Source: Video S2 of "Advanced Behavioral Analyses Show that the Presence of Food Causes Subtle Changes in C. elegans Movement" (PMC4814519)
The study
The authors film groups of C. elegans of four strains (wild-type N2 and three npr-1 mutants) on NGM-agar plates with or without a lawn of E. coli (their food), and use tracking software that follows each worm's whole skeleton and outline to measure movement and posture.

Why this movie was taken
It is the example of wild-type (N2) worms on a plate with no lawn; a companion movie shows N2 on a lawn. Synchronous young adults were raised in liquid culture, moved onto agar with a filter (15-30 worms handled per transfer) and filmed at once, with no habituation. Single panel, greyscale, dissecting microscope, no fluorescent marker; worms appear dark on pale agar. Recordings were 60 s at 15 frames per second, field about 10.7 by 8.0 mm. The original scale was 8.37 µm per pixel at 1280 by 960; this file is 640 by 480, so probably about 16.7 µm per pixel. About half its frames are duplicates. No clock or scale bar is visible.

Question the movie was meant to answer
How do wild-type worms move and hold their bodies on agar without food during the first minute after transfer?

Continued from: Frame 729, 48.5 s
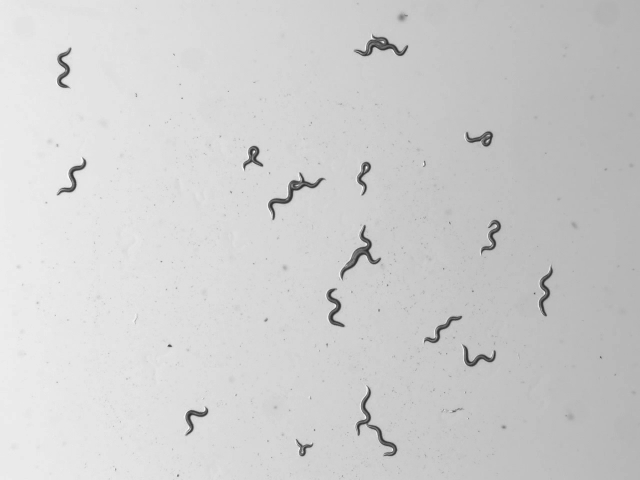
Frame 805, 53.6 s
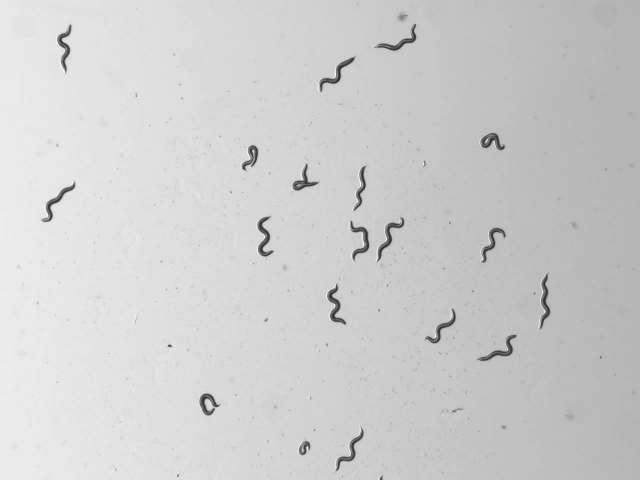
Crawling force now breaks every contact between adults, leaving the visible worms apart by 53.6 s. The bottom pair part by about 49 s, and the lower worm crawls almost out of view. Above the centre, the matched pair separate by 50.2 s, ending a contact of about 24 s; one leaves at roughly 120 µm/s at the inferred scale, while the other stays folded. The central pair separate by 51.9 s, and the top pair slide lengthwise to end-to-end contact before parting by 52.7 s. Even the longest contact was therefore reversible, with no lasting aggregate at this moment.

The worm right of upper centre opens its roughly 22-s loop by about 51.5 s and regains shallow bends, so its posture was a prolonged bend, not permanent locking. The right-hand upper worm draws one end in and pushes the other out, but keeps a loop. At lower left, an adult that had backed up until about 50 s curls its formerly leading end into a nearly closed ring without touch, probably an omega turn following a reversal.

Free worms mostly travel 30–140 µm/s. Isolated worms now cover roughly half the distance they did in the first 20 s, so locomotion has slowed on average.

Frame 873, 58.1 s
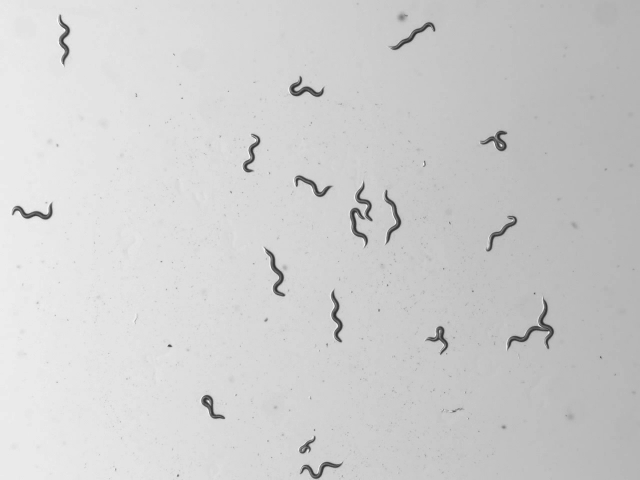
Crawling makes new contacts within seconds of the last ones breaking, so the earlier separation was a brief state. At lower right, one crawler drives into the far-right worm by 55.9 s and they remain overlapped. In the centre, two worms converge end-on, hook their facing ends and appear to touch by 58.1 s. Touch could shape these bends, but neither contact shows attraction.

Turning continues alongside. The folded worm above the centre and its looped left neighbour both open by about 55.9 s, yet barely travel, as after earlier turns. The worm left of the colliding pair at lower right curls one end from 54.3 s and stays looped, probably a new omega turn begun without contact. The lower-left ring extends one end, and the right-hand upper worm's long-held loop loosens, then refolds with its free end extended.

Free worms make roughly 30–140 µm/s at the inferred scale, with a median near half that of the first 20 s. Several worms followed from early in the movie have slowed too, so this is not only fast worms leaving the field. Fading transfer disturbance or more frequent turning could explain it.

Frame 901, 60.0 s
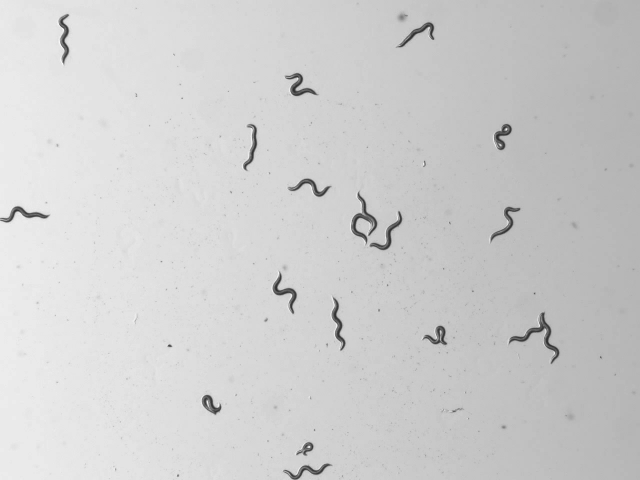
By the end of the minute, crawling, turning and colliding all still coexist. In the centre, one worm slides its end along its curled partner, and together they enclose a ring-shaped gap by 60.0 s. Their right-hand neighbour crawls down and brings its leading end close to them, though a narrow gap remains. At lower right, the far-right worm slides past its partner until they touch near its rear end, so propulsion is again undoing an overlap.

The right-hand upper worm draws in its free end while its other end curls into a new loop, so its body wave progresses without freeing it. The lower-left ring retracts its extended end, which was therefore not an exit.

Free worms make roughly 20–190 µm/s at the inferred scale. The fastest match many early values, but the typical worm remains slow, so vigorous crawling persists in a minority. About 18 adults remain in view, none in a large cluster: the minute shows variable locomotion that slows on average, with frequent turning and mostly reversible contacts.

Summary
Each worm crawls by alternating dorsal and ventral muscle contractions, whose bends travel along the body and push against the agar. Premotor circuits, tuned by touch and food sensing, are known from other work to switch between running, reversing and turning.

Within 2.9 s most worms were travelling, and steady crawlers mostly made about 100–250 µm/s at the inferred scale. Runs were interrupted by short reversals and deep one-sided bends. Several isolated worms looped near 23 s; two had resumed crawling by 28 s, while others held loops far longer. Many turns began without contact.

Worms also collided, slid flank to flank and separated. The longest contact was one pair above the centre, together from about 26 to 50 s; others lasted about 10 s, yet all visible adults were apart at 53.6 s. New contacts followed by 58 s. No large cluster formed by 60.0 s. The median speed of isolated worms fell from about 115 µm/s in the first 20 s to about 50 µm/s in the last 20 s. Fast worms leaving the field may add to this, but several followed individuals slowed too.

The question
Partly answered. Without food, wild-type worms crawl vigorously at first but unevenly, with shallow to strongly sinuous S-shaped bodies and frequent hairpins and loops. Crawling is clear from 0.0–2.9 s, mixed postures at 0.0, 12.1 and 38.5 s, and turning at 23.1–28.4 s. They stay mostly dispersed, as at 53.6 s; brief attraction is not excluded.

The movie cannot show that missing food causes this, since it is one plate of freshly transferred worms. In the companion lawn movie, isolated worms start at a similar median speed (about 120 µm/s), vary less between individuals and slow less, to about 85 µm/s. One plate each cannot establish a food effect. Where the ends taper clearly, the blunter end usually leads, so most runs are probably forward, and reversals show as backing along the body axis. Speeds depend on an inferred scale; wave frequency and amplitude still need tracking.

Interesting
First, some loops lasted unusually long: one about 22 s (29.5–51.5 s), and another worm stayed looped, with rearrangement, from about 34 s almost to the end. Sustained one-sided motor drive or surface-film adhesion where the body crosses itself could explain this. The duration is fairly certain, the cause unknown. Calcium imaging of head motor neurons and muscle, on wetter and drier agar, would help separate them.

Second, several deep bends followed a brief reversal (16–19, 32.5–35, 43–45.5 and 47.5–53.5 s), with the formerly leading end curling. This matches the reversal-then-omega sequence of the escape response [PMC5030097], although no touch was seen. Comparing reversal and turn timing with and without food would show whether it is local search or a reaction to transfer.

Third, neighbouring worms matched bends while flank to flank (23.1, 28.4 and 38.5 s), and one pair stayed together for about 24 s, including a sharp fold. Mechanical coupling is likely, but social sensing is possible. Phase could be tracked in touch-defective or chemosensory mutants and with varied film thickness.

Finally, a noticeably smaller worm near the lower edge (12.1, 38.5 and 60.0 s), about half the imaged area of the others, was still bending and looping. It is probably a larva or a slow-developing animal in the synchronous culture. I am confident of its size, not its stage.

